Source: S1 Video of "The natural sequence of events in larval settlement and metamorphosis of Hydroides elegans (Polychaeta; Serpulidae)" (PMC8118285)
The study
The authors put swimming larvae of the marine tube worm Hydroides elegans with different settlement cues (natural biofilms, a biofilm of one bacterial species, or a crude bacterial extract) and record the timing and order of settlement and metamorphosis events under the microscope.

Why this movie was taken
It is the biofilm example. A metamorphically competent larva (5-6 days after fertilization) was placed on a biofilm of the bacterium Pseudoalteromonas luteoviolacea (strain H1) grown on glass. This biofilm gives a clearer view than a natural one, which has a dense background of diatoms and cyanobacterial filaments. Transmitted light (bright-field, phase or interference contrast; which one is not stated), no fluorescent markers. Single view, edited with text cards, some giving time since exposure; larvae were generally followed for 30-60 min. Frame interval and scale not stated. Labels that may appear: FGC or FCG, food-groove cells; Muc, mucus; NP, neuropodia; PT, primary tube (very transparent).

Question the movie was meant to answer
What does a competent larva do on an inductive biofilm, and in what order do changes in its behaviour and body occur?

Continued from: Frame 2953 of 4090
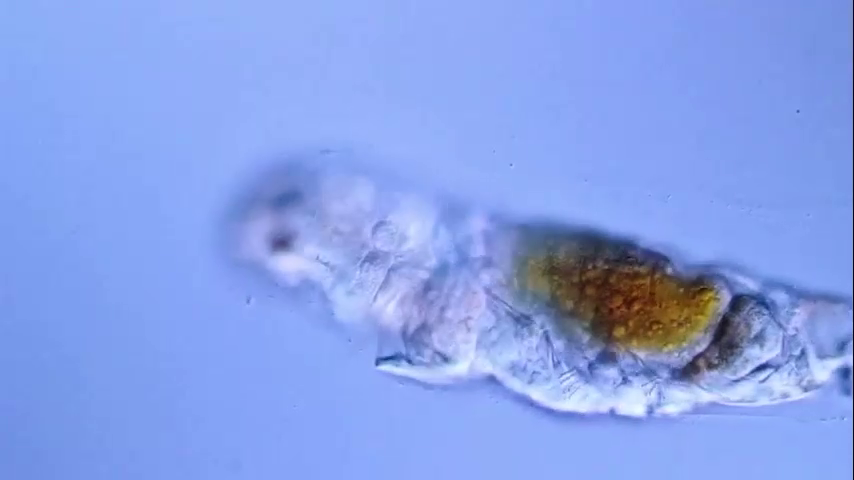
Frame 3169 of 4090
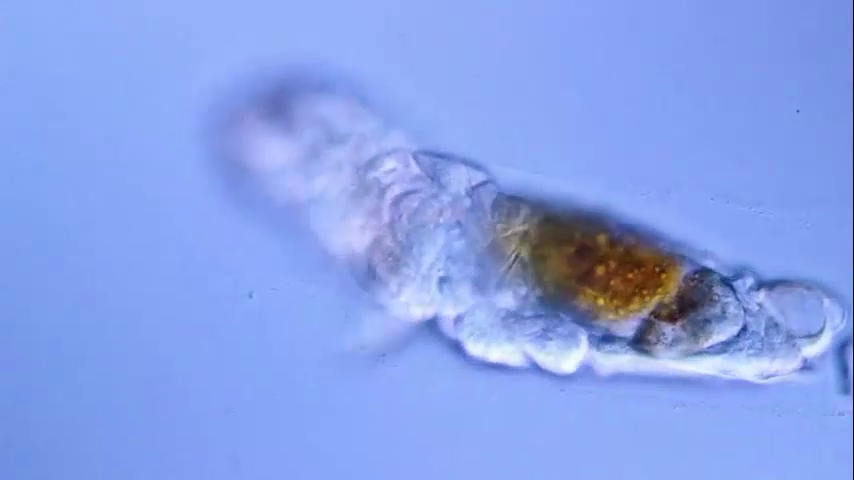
The worm is still working inside its tube, rolling and shortening while its posterior neuropodium stays out. The NP label marks a pointed lobe at the hind end of the trunk, beside the tail and directed backward, which grows out of the fold seen in the last view. The lobe remains beside the tail after the worm rolls, so extension seems to be held, perhaps by body-fluid pressure, though uncini gripping the wall cannot be resolved.

At the front of the trunk a very thin, rounded, transparent membrane balloons from the collar's edge on one side and later draws back. It is far thinner than the fleshy fold seen before, which fits the reported thinning, and it can evidently be spread and furled.

The animal turns to a symmetrical view and back, and its tail tip draws forward, then back out, relative to fixed debris, as longitudinal muscles would do. Curved chaetae swing out from the trunk and fold away again. Faint, particle-dotted lines on both sides stay put while it turns; if they mark the tube's margin, the rear fits loosely. By the end, rounded lobes bulge along the trunk, probably from contraction of the body wall. The midgut remains full.

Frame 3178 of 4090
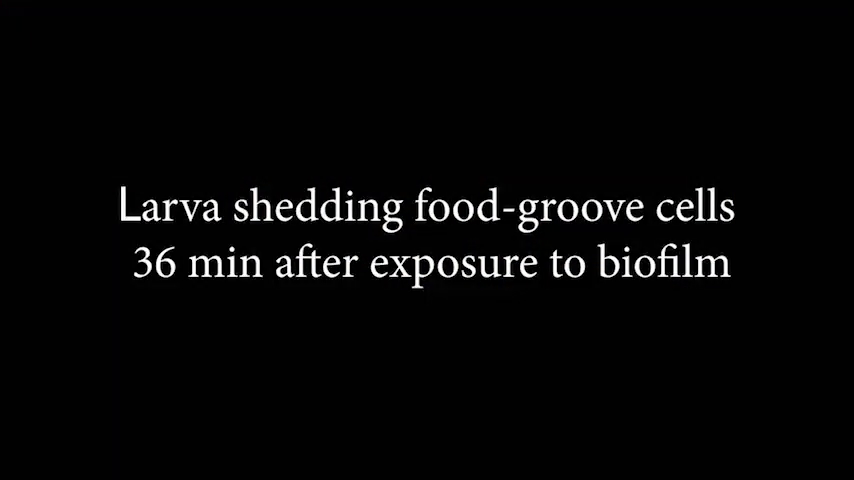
The worm is now giving up its larval feeding apparatus: the authors' card reports food-groove cells being shed at 36 min, 3 min after the posterior neuropodia extended and 11 min after the last prototroch cilia went. No animal is in view, and its head was out of focus just before, so the release is not yet confirmed. The report does fit the irregular mounds that stayed beside the head after the prototroch was lost, which I had tentatively read as food-groove cells.

The card says cells here but cilia for the prototroch, so whole cells probably detach, perhaps by loosening their junctions while neighbouring epidermis closes beneath them. Programmed cell death could contribute, but the card cannot show it. Swimming and feeding structures therefore go in separate steps. Without the groove, the worm probably cannot feed until its tentacles work, and the food still packing the midgut when last seen could help bridge that gap.

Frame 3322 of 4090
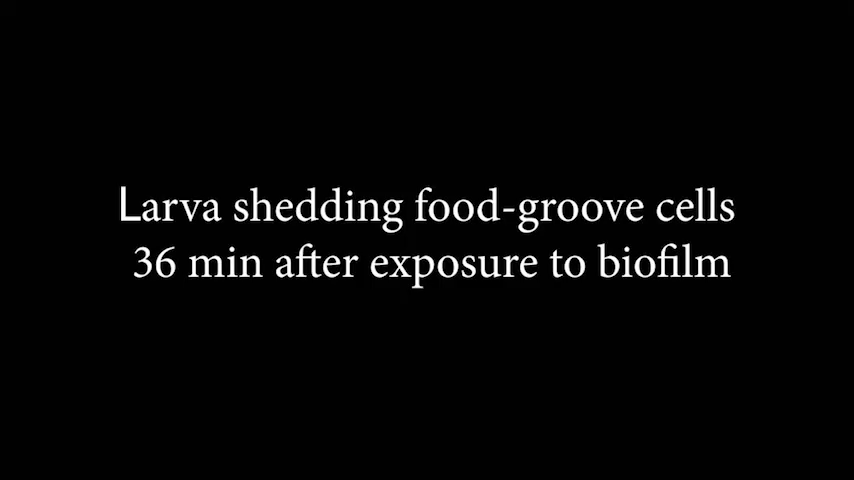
The worm cannot be seen in this interval: the same 36 min card stays up throughout, so it adds nothing on how, or how fast, the food-groove cells leave. The wording, "shedding", describes a process under way, so 36 min need not mark its start or its end, and the 11 min gap after prototroch loss is only approximate. The word cells is probably deliberate: in the authors' companion recording of a larva given a crude bacterial extract, prototroch cilia, food-groove cells and prototroch cells are named as three separate losses, and the labelled cells stand off the body as small clumps. Here the prototroch cells themselves may therefore still be in place, or may have gone unremarked.

The next view of the head can separate the possibilities. If whole cells detach, rounded clumps should come away from the tissue beside the head and perhaps collect inside the tube. If the tissue is resorbed instead, the mounds should shrink with nothing released.

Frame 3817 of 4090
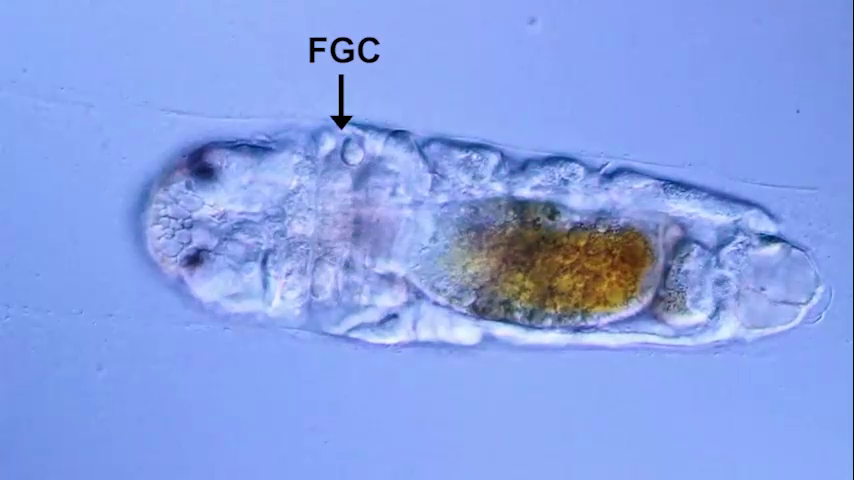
The worm appears to be losing its food-groove cells as whole, rounded units. Under the FGC label, in the furrow where head meets trunk, two or three rounded cells first lie pressed together, unlike the closely packed epidermis around them. Late in the interval one of them slips backward and inward past its neighbour by about half its own diameter and ends as a clear, sharply bounded sphere with a gap beside it. The tissue around it stays still, so this is movement of the cell itself and not of the worm, although focus also changes. A cell that can slide past its neighbours has probably lost its junctions with them, which favours detachment over resorption. It has not left the body outline.

The label places these cells at the neck, so the mounds I read along the sides of the head are less likely to be food groove and could be early branchial tissue; no separate tentacles show yet. Between the eyes, the head surface resolves into a patch of polygonal cells, so epidermis there remains intact. The midgut is still packed with granules and droplets, probably partly digested algae, so tissue loss remains local while the gut persists.

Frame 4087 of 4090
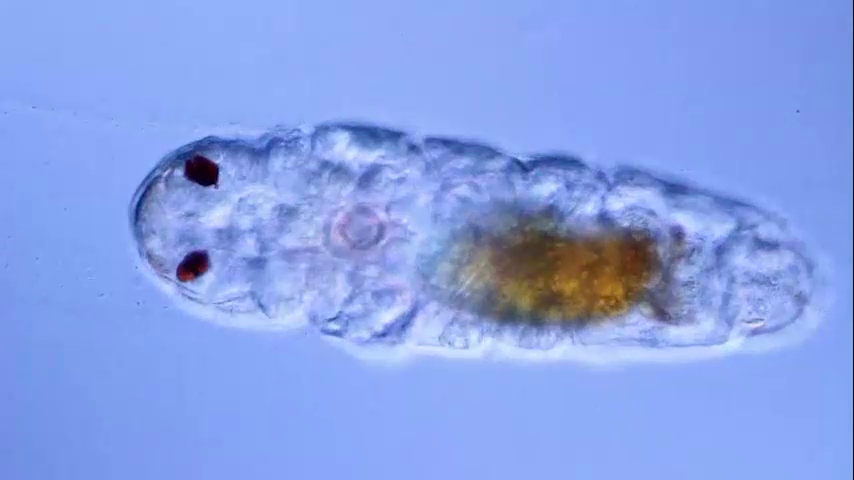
The worm ends the movie lying quietly in its tube with larval parts reported lost but no feeding crown yet. Most of the change comes from focusing through a nearly still body. The rounded food-groove cell at the neck brightens, then disappears as deeper tissue comes into focus. It never visibly crosses the body outline, so whole-cell detachment remains likely but unproven.

The deeper view shows two compact, pigmented eyes, so these larval sense organs persist. On the midline ahead of the midgut, a pinkish, rounded structure resolves into concentric rings, probably the foregut's wall and lumen seen end-on. Wrinkled tissue at the neck could be folded collar or remnants of the feeding apparatus.

The head is still a smooth dome without separate tentacles, and the midgut remains full. Fast steps using ready-made parts thus come first: mucus, attachment, tube, ciliary loss, collar, neuropodia, then food-groove shedding. Tentacle outgrowth probably needs slower growth and new gene expression, and lies beyond this recording.

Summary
A competent *Hydroides* larva reads a bacterial cue and becomes a tube-dweller, first through behaviour and secretion, then by removing larval parts and deploying adult ones. Times are the authors' cards, after exposure. At about 13 min it slowed, trailing posterior mucus while moving head-first along the film; at 14 min it attached. By 15.5 min it had secreted a primary tube, while it rolled and arched, and it later slid back and forth inside walls that stayed fixed. Prototroch cilia were shed on the left at 20 min and completely by 25 min, and the head lost its ciliated flare. The collar had turned forward and thinned by 32 min, posterior neuropodia extended at 33 min and food-groove cells were being shed at 36 min. This speed favours stored secretions, muscle or fluid pressure, and release of ready-made tissue over growth. By the end the worm lay quietly with both eyes and a full midgut, but no separate tentacles.

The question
Partly answered. The order is slowing and mucus trailing, attachment, primary tube, prototroch loss, collar turning, neuropodial extension, then food-groove shedding. The mucus strand (frame 280), slow advance (379), tube walls extending ahead of the head (1522–1900), long cilia persisting on at least one side (1660–1880) and then gone (2044–2341), the forward-facing collar (2485) and the posterior neuropodium (2953–3169) are visible. Attachment, the start of secretion, each release of cilia and the collar swing rest on cards. A rounded cell at the neck slips past its neighbour (3774–3830), which supports food-groove shedding, but none visibly leaves the body. Other work agrees that intact biofilms give attachment and tube before loss of cilia [PMC11271524]. In the authors' companion recording with bacterial extract the order is reversed: cilia at 8 min, food-groove cells at 9 min, prototroch cells at 10 min and the tube by 16 min. One edited larva per cue cannot show how fixed either order is, and tentacle outgrowth lies beyond this recording.

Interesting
1. Rolling, and then sliding by up to about a third of a body length, accompanied tube building; movement was rarer later, though it resumed after one pause. It may mould soft secretion and lengthen the tube (moderate confidence). Label the secretion with fluorescent lectin and compare tube evenness and length in freely moving and muscle-relaxed larvae.

2. Prototroch loss was reported on one side 5 min before completion, and food-groove loss 11 min after that. Neighbouring ciliated cells may differ in sensitivity to a shared signal, or in adhesion (high confidence in the reported order, low in the cause). The companion recording names prototroch cilia and prototroch cells as separate losses, so cilia may go before their cells. Image labelled cilia, membranes and junctions in many larvae, with a cell-death reporter, to test this and whether left always goes first.

3. The midgut stayed packed while the larval feeding apparatus was being lost. Stored food may fuel the interval before tentacles work (low to moderate confidence). Give larvae labelled algae, compare fed larvae with ones whose guts have emptied, and measure tentacle growth and survival.

